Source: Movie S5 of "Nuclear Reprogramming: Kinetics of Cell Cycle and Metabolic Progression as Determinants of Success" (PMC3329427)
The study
The authors make mouse embryos by transferring cumulus cell nuclei into oocytes (NT, cloned) or by intracytoplasmic sperm injection (ICSI, fertilized controls), film them in culture in α-MEM, and time the divisions of each cell.

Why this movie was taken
It is one example from the time-lapse records used to follow individual cells through the cleavage divisions. It shows a single embryo; the caption does not say whether it is NT or ICSI. By the general protocol, images are taken every 20 min: bright field (grey, 580/10 nm filter) until about 48 h after activation, then confocal fluorescence sections 5 µm apart until about 96 h. Green is histone H2b-GFP, a transgene expressed in all cells that marks chromatin, so nuclei and chromosomes are seen. There is one panel, with no printed clock or scale bar; the exact start and end times and how the sections are displayed are not stated for this movie.

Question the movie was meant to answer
How do the cells and nuclei of this embryo behave from one division to the next, and how far does the embryo develop?

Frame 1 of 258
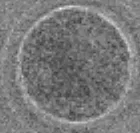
The embryo is still a single cell: one undivided, granular mass of cytoplasm fills the round outline, with no cleavage furrow. Bright field shows refractile edges and granules, so the sharp rim is probably the egg surface lying close to the inner zona pellucida, and the faint arc outside it the zona's outer margin. A slightly paler area near one edge might be perivitelline space.

A mouse zygote is known to replicate its DNA in pronuclei, enter its first mitosis within about a day of activation, and then cleave without growing, so each division partitions the same cytoplasm. Maternal stores drive the first cycle, and the major activation of the embryo's own genome comes at the two-cell stage. After about eight cells, blastomeres compact, and outer and inner cells become trophectoderm and inner cell mass.

This frame alone cannot tell a clone from a fertilized egg, because no pronuclei can be resolved in the granular cytoplasm. However, part of the same embryo appears at the edge of the authors' film of nuclear-transfer embryos (Movie S3), so it is a clone and must do all this with a reprogrammed cumulus nucleus. That film's clock puts this frame at 10:28 h after activation. H2b-GFP is not shown yet, so chromatin state is unknown; the cell looks intact and is most likely in its first cycle.

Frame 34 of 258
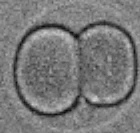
The zygote has completed its first cleavage, partitioning its cytoplasm into two blastomeres. It is whole at frame 13 and divided at frame 14, about 14.8 h after activation, so the furrow closed within a single 20-min interval. Known animal-cell cytokinesis uses an actomyosin ring placed by the anaphase spindle; neither is visible here.

The daughters, tilted over each other at first and elongated, settle side by side, become rounder and stay pressed together within the faint zona. One looks slightly larger in outline, though tilt or focus could contribute. The rim follows each blastomere, confirming that it marks the cell surface; its darkening probably reflects focus. A small body in the cleft could be a polar body or a cytoplasmic fragment.

Neither blastomere divides again over the next 20 frames, nearly 7 h. This fits the normally long second cycle, when DNA replication and major genome activation are known to occur. Cleavage alone does not show that chromosomes segregated correctly.

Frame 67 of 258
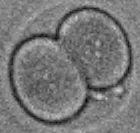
The embryo remains in its second cell cycle: neither blastomere forms a furrow across these 33 frames, about 11 h. Counting from frame 14, the two-cell stage has lasted about 17.7 h, still compatible with the long mouse second cycle, commonly about 18-22 h. The smooth surfaces and lack of fragmentation argue against overt degeneration, though they cannot exclude arrest. Small round features near the middle of each blastomere could be nucleoli in interphase nuclei, but no nuclear envelope is clear enough to confirm this.

The pair gradually turns, tilting its shared boundary, either within the zona or with it. One small body becomes distinct beside the cleft by frame 51 and another by frame 61, probably brought into focus by that turning. They could be polar bodies or cytoplasmic fragments. In a clone the oocyte's own spindle is removed, and activation is generally done with an actin inhibitor to stop chromosomes leaving in a pseudo-second polar body (PMC3813513), so two small bodies do not have to be the two polar bodies of a fertilized egg.

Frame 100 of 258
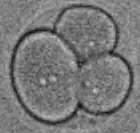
The embryo has become three-celled: one blastomere has entered mitosis and cleaved, while its sister is still in the second cycle. The divider is whole at frame 86 and has two similar-sized daughters at frame 87, about 39 h after activation, with their new boundary running roughly across the old contact. Its cycle therefore lasted about 24.3 h, beyond the usual range, and arrest is now excluded for this cell.

The nucleolus-like spots in the mother are still faintly present at frame 83 and gone at frame 84, while the sister keeps hers, so they disappear 40-80 min before the cleft forms. They are indistinct in the new daughters and clearer by frame 100. That fits nucleoli dissolving at mitosis and rebuilding in interphase, though focus could contribute. Similar spots in the undivided sister suggest it is still in interphase.

The sister lags by at least 4.3 h. Some asynchrony is normal at this stage, but this gap is fairly long; slow replication or a G2 checkpoint responding to DNA or chromosome damage are possible causes. The small bodies beside the cleft fade from view as the cells rearrange.

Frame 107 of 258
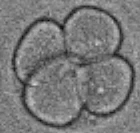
The lagging blastomere has now gone through mitosis and cleaved, bringing the embryo to four cells and ruling out a permanent second-cycle arrest. Its two nucleolus-like spots draw together by frame 103 and are gone at frame 104. Similar spots persist in the neighbours, so nucleolar disassembly at mitotic entry explains this better than a general focus change. The cell's contact with one neighbour sharpens as that neighbour flattens, probably because mitotic cortical tension is rounding the divider.

It is still whole at frame 106 and has two daughters at frame 107, so the cleft formed within about 20 min, some 40-80 min after the spots vanished. Its sister showed the same interval, so mitosis itself took about equally long in both. The new boundary crosses the mother's long axis, as expected if the spindle lay along that axis. Neither daughter shows clear spots yet, consistent with mitotic exit.

This cell's cycle lasted about 31 h, trailing its sister by about 6.7 h. Because mitosis was not prolonged, the delay probably lay in S or G2. Chromosome segregation remains untested.

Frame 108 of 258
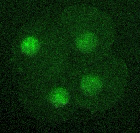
The four-cell embryo has one rounded nucleus in each blastomere, so both second-cycle divisions delivered chromatin to both daughters. The recording has switched to fluorescence, making H2b-GFP visible for the first time; its appearance is not the transgene turning on. All four nuclei are smooth and rounded, with no condensed plates or separating chromosome sets, so none appears to be in mitosis. The weak cytoplasmic signal outlines four separate lobes with clefts between them, so the four cells are still individual.

The two nuclei of the later-born pair are about 20-40% brighter than the others though hardly smaller. They lie in cells that lacked clear nucleolus-like spots, so they are probably recently re-formed nuclei whose chromatin is still compact: by the NT film's clock this frame comes 43 min after the previous one. Depth or histone content could also explain it. The neighbours' spots lay at or near their dimmer nuclei, weakly supporting the nucleolus interpretation.

No definite micronucleus or bridge is visible; one faint fleck is barely above noise. Gross segregation thus looks successful, but a missing chromosome or a fragment outside the sampled sections could escape detection.

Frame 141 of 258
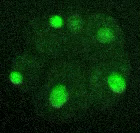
Two of the four blastomeres have fused, and the binucleate cell has divided as one. All four nuclei first enlarge, fitting nuclear import and replication. Until about frame 127 the cytoplasmic signal outlines four lobes. Between frames 128 and 134 the cleft between one late-born and one early-born cell fills in, leaving a single elongated cell, while their nuclei approach and lie side by side from frame 132. These cells came from different two-cell blastomeres, so this is fusion of non-sisters rather than failed cytokinesis. What opened the membranes is not visible.

Both nuclei condense together into one large prometaphase figure at frame 138, align on one long plate at 139, and give two large chromatin masses at 140. A shared cytoplasm would put both genomes under one mitotic control. Each daughter nucleus soon carries about twice the H2b-GFP of the unfused cells' daughters, as expected for tetraploidy. A speck off the plate at frame 139 may be unaligned chromatin.

The unfused early cell reaches anaphase by frame 137 after about 17 h; the unfused late cell divides by frame 141 after about 11.7 h, partly recovering its delay. The embryo therefore completes its third round with six cells, two probably tetraploid, instead of eight.

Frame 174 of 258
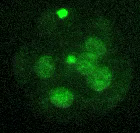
The six-cell embryo passes to eight cells as its fourth round of cleavage begins. All nuclei expand and dim after the last mitoses. The two nuclei descended from the fused cell stay the largest, which fits doubled DNA content rather than a delayed third cycle.

One of these probable tetraploid cells divides first. Its nucleus is in interphase at frame 165, condensed at 166-167, and split at 168 into a bright compact daughter near the embryo's edge and another lying inward against a neighbour. That cycle took about 9.3 h from its birth at frame 140, so extra chromosomes did not slow it. The inward daughter soon overlaps the neighbouring nuclei at another depth.

A cell from the unfused late lineage follows: it is condensed at frames 172-173 and by 174 has two separated chromatin masses, one outward and one inward, after about 11 h. Their unequal sizes could reflect orientation, depth or uneven segregation. The other fused-cell descendant and both early-lineage cells are still in interphase, so divisions now follow neither the order of birth nor ploidy.

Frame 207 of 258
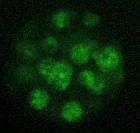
The embryo passes from eight cells to twelve in a burst, rests mostly in interphase, then adds two or three more. The remaining fused-cell descendant condenses at frames 177-178 and has separated by 179, about 13 h after its birth. The two early-lineage cells form plates at 180-182 and have divided by 182 and 183, after about 15 h, and the last late-lineage cell divides by 184. All six third-round cells have then divided, although overlap makes only about eleven nuclei distinct. The spread, from 9 to 15 h per cycle, shows strong asynchrony.

A tiny H2b-GFP fleck appears beside one new daughter of the fused lineage at frame 179 and stays visible until about 185. Its timing suggests a chromatin fragment left at anaphase, as multipolar or misaligned tetraploid mitoses can produce, but it is small and unconfirmed.

From frame 185 to 200 the nuclei expand. A large peripheral nucleus of the fused lineage condenses at 201 and gives two similar masses at 203, about 12 h after its birth, while a second cell condenses at 202 and divides at 203. Another nucleus shows condensed chromatin at 206. The embryo has about fourteen cells, fitting an asynchronous morula.

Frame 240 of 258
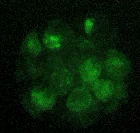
The embryo keeps dividing as an asynchronous morula, with blastomeres entering mitosis one after another. A compact daughter at frame 208 probably completes the division begun at 206. One inner cell forms a plate at 215-216 and separates at 217. The large peripheral nucleus, a fused-lineage cell, condenses at 218, aligns on a long bright plate at 219-220 and splits at 221 into two widely spaced masses, about 14 h after its birth. A short projection at 218 is drawn into the plate, so it was probably not a lost chromosome. A dim peripheral cell divides by 220, another cell gives separated masses at 228, and an inner one at 237.

One condensed mass is harder to read. It overlaps an interphase nucleus at frames 227-230, and a similar mass sits in a cleared, rounded cell at 231-234: either one mitosis lasting over 2 h or two in succession. A compact wedge is left near the embryo's edge by frame 240, which could be a new daughter or a pyknotic nucleus. Another nucleus is in prometaphase at 240.

Counting divisions suggests roughly 20 cells, more than the overlapping nuclei show. No blastocoel is evident.

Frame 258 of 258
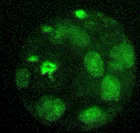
The embryo is still dividing when the movie ends, 96.5 h after activation. The cell in prometaphase at frame 240 aligns at 241 and separates at 242. Another nucleus, in interphase at 244, is condensed at 245, stays irregular through 248 and separates only at 249, into two masses that become rounded nuclei by 252. Its 60-80 min from condensation to separation is longer than in several earlier cells, which may mean slow chromosome alignment. At 257 a further cell is condensed, and by 258 two bright bars flank its former position, probably anaphase or telophase. The large central nucleus condenses from 256 and forms a chromosome ring at 258, probably a prometaphase rosette; its trailing strand may be unaligned chromosomes.

The wedge-shaped mass expands into a small nucleus through 252, then is compact again from 254 to the end. Mitosis only about 5 h later would be unusually early, so pyknosis is possible.

Counting divisions gives about 22-24 cells if none was lost, though far fewer nuclei are separable. From frame 254 the lobed outline becomes smooth and round, with most nuclei at the rim and a dark zone inside. That suggests late compaction or the start of cavitation, but the embryo barely expands and no blastocoel is confirmed. Two neighbouring clones in Movie S3 have clear cavities by now, so this one is slow.

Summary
The embryo divides a fixed volume of egg cytoplasm into smaller cells, and each cycle must copy the genome and hand a complete set to both daughters; H2b-GFP reports how chromatin is packed, placed and, roughly, how much there is. The same embryo lies at the edge of the authors' film of nuclear-transfer embryos (Movie S3), so it is a clone, and that film's clock runs from 10.5 to 96.5 h after activation. The zygote cleaved at about 14.8 h. One two-cell blastomere divided at 39.1 h and its sister at 45.8 h, making four cells with one nucleus each. At about 53-55 h, two non-sister blastomeres fused. Their nuclei met, condensed together at 56.5 h and shared one metaphase plate, giving two daughters with about twice the H2b-GFP of the others, probably tetraploid. The embryo thus went from four cells, through three, to six at 57.5 h, then eight at 68.5 h, twelve at about 72 h and about fourteen at 79.5 h. Counting divisions gives roughly 22-24 by the end, if none was lost. Fourth cycles ranged from about 9 to 15 h, and the fused lineage was not consistently slower.

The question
The movie answers most of it. Cells divide cleanly to four (frames 13-14, 86-87, 106-107), each with one nucleus at frame 108. The third round then goes wrong by cell fusion: two outlines merge at frames 128-134, two nuclei enter one mitosis at 138, and two large nuclei emerge at 140-141, while the two unfused cells divide normally. The result is a mosaic of apparently diploid and tetraploid cells. All six third-round cells divide again by frame 184, and later divisions follow at least to frame 258. Overlapping depths make later counts and lineages provisional. The embryo ends as a late morula with a smooth outline and perhaps beginning cavitation, but no confirmed blastocoel, while two neighbouring clones have cavities. The movie cannot establish chromosome number, what caused the fusion, or later competence. Fusion need not block development: in another study, 25 of 32 mouse embryos with two blastomeres laser-fused at the four-cell stage reached blastocyst (PMC3515590).

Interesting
1. Two non-sister blastomeres fused and their genomes entered one spindle (frames 128-141). Confidence is high for the fusion and shared mitosis; tetraploidy is inferred from doubled H2b-GFP. The cause is unknown; membrane damage from manipulation or light are guesses. A membrane marker with H2b-GFP would show where the membranes open, and karyotyping would test ploidy.

2. The two fused-cell daughters divided after about 9.3 and 13 h (frames 140-168 and 140-179), within the range of the unfused lineages, so extra DNA did not consistently delay them. One left a small chromatin fleck at frames 179-185, perhaps a segregation error. Confidence in the timing is good, in the fleck low. Faster imaging with a kinetochore label, then sequencing of single daughters, would test it.

3. Two-cell sisters divided 6.7 h apart, yet in both the nucleolus-like spots vanished 40-80 min before cleavage (frames 83-87 and 103-107). The lag therefore probably lies in S or G2. Confidence is moderate. A live PCNA reporter would time S and G2, and γH2AX staining of lagging cells would test for damage.

